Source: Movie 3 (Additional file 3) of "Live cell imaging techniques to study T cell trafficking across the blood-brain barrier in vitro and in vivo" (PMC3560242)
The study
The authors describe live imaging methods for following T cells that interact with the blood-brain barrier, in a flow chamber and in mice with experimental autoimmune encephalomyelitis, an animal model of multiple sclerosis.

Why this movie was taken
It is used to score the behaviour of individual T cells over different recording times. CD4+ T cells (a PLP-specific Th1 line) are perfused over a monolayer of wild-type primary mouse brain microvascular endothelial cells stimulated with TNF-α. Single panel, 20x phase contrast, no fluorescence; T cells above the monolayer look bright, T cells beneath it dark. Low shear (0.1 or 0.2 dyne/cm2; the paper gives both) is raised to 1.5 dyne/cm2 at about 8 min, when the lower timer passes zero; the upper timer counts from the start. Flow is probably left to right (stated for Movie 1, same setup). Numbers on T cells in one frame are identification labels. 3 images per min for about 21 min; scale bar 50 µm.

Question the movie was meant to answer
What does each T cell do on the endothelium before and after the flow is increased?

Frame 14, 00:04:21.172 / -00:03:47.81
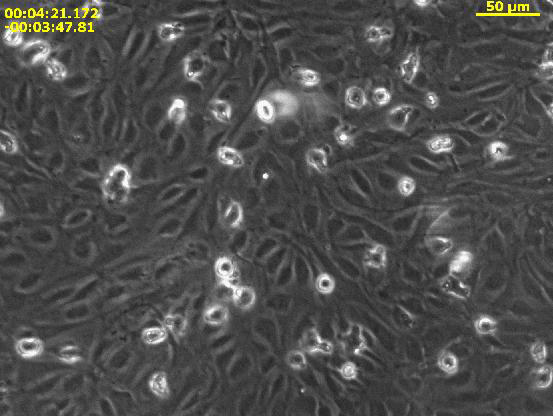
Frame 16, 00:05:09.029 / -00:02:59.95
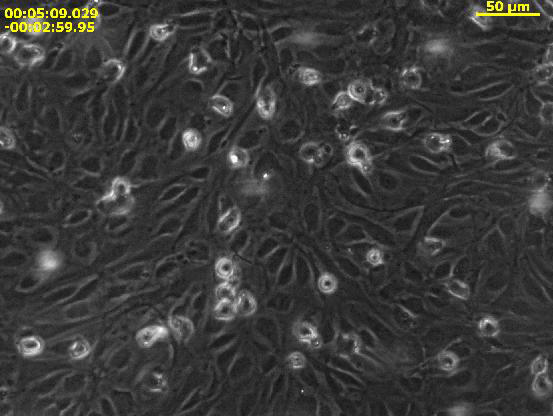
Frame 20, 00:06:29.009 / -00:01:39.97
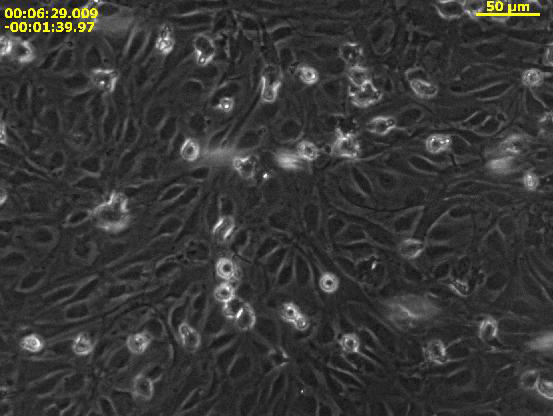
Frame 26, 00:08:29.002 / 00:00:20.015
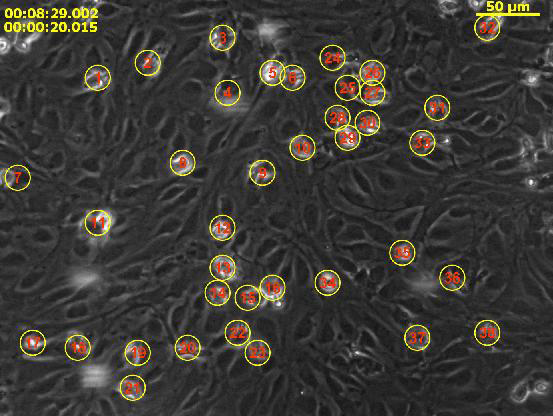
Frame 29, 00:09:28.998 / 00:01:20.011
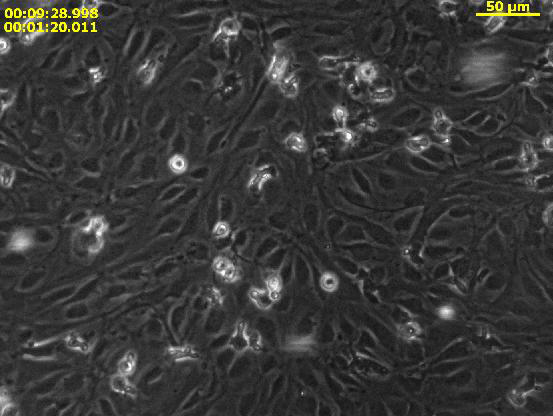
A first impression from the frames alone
One patch of endothelium appears to be used repeatedly for crossing. Seen: a bright cell beside the endothelial ring becomes a dark, flecked body by frame 16. In frames 28-33, at least two bright bodies at the same place shrink to dots beside growing dark arms. In frames 52-65, further bright cells converge on the upstream side of this patch and are partly replaced by dark flecks. The whole area is only about 50 µm across, while large endothelial areas nearby, including the big cell just downstream, host almost none. Known: in other systems leukocytes can prefer certain crossing sites. Inference: an early crossing may leave a permissive site, or the patch may differ in junctions or adhesion molecules. Chance, or simply more T cells landing here, is the main alternative.

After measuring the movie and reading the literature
Several T cells cross one endothelial patch
In one movie, 5 of 28 hand-listed T cell crossings (3 of them unambiguous) fall in one stretch of brain endothelium about 90 by 60 micrometres, but once the uneven placing of the attached T cells and the choice of the patch after looking are allowed for, this is not clearly more than chance.

First, what is missing. The clustering test in this one movie does not establish a favoured patch, the test of priming came out against it, Movie 1 could not be measured, and junctions or ICAM-1 cannot be seen. Cause is untested.

T cells on brain endothelium look bright above the monolayer and dark beneath it. At full resolution 5 of 28 hand-listed bright-to-dark changes lie in the patch. A cell beside the small ring darkens over frames 14-16; cells 29 and 30 shrink while dark arms grow over frames 28-33; later two cells at the upstream side are partly or wholly replaced by dark flecks. Three events are firm. The first may have reversed, because bright cell 28 appears where its dark body lay, across a 40-second gap and a duplicated frame; the fourth is unfinished at the end. The late entries are 45-60 um upstream of the early ones, so the patch is about 92 by 59 um, not one doorway, and many flecks near the ring are probably earlier crossers moving beneath.

I compared the events with random choices among cells attached at the same times. Nearest-neighbour distance (p=0.28), most events within 25 um (p=0.74), the best 50 um window (p=0.63) and distance to earlier crossings (p=0.19 and 0.77) are at chance. Against my reading, the patch has five events where 2.1 are expected (p=0.04, or 0.016 after removing five confounded events elsewhere), and the busiest window of that size in the whole movie, with seven events, contains it. Corrected for searching the field, that window gives p=0.07-0.08, or 0.12 without the confounded events; dropping the two doubtful patch events removes the excess (p=0.31). The 25 um test would catch five planted crossings in 99% of runs but three in only 11%.

Movie 2 has one suggestive case: a second T cell reaches the border where one has just gone under and seems to begin crossing, unfinished at the end.

The source paper says T cells seek 'rare sites permissive for diapedesis', and its Figure 2B scores 43% of 37 labelled cells as crossed by 20 min, without mapping sites. The general idea is in print: neutrophil hotspots from uneven ICAM-1, priming by a first wave, tricellular junctions favoured by CD4 T cells in this very model, lymphocyte hot spots in lymph nodes.

My judgement: crossings are present, but the patch is not shown to be special. Uneven placing of T cells is enough (about 60%); a weak permissive area remains possible (about 30%). Many movies with junctions and ICAM-1 labelled would decide.

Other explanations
A. A pre-existing permissive area (ICAM-1-high cells, junction protrusions, tricellular junctions). For: shown in other systems, tricellular junctions in this very model; the local excess above. Against: not significant after correction, vanishes when events 1 and 4 are dropped (p=0.31); no junction or ICAM-1 image. About 0.3.
B. An earlier crossing primes the place. For: time order, one unfinished Movie 2 example. Against: later crossings not closer to earlier ones than chance (p=0.19, 0.77). About 0.07.
C. The dark bodies are one wandering cell or flattened cells on top. For: some flecks look like migrating earlier bodies. Against: cells 29 and 30 shrink at the same time as separate bright bodies while dark arms grow. About 0.03 as the whole account.

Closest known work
Nearest: PMC9827561 (passages opened): neutrophils on TNF-treated HUVEC under flow; 729 crossings in 21 movies are closer together than random spots; hotspots follow uneven ICAM-1. Same idea and test; differs in cell type, endothelium and a uniform-random null.
PMC10407253 (passages opened): a first neutrophil wave primes the endothelium and a second is found near it (JNK1/MARCKSL1). Same as the first reader's 'permissive site'; differs in cell type.
PMC8121105 (passages opened): same laboratory and pMBMEC-under-flow model, CD4 T cells; 40-60% cross at tricellular junctions, above chance. Differs: IL-1beta; junction class, not repeated use of one place.
PMC9715433 (passages opened): T- and B-cell hot spots in lymph-node venules in vivo.
PMC8437435, PMC10503216 (abstracts only): neutrophil hotspots, junction protrusions, ICAM-2.
Left as new: only a possible, unproven re-use of one place by Th1 cells on brain endothelium.

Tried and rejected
Cumulative dark-pixel map of Movie 3: dominated by stationary cells, not used. Automatic dark-cell detection in Movie 1: failed its positive control, its p-values are discarded. Uniform-random null (nearest neighbour p=0.16): wrong comparison, since attached cells are unevenly placed, and also not significant. An uncorrected binomial for the patch (p=0.045) is superseded by the matched null. Reversal of event 1 at the flow step (cell 28): noted, unprovable across the 40 s gap and duplicated frame.

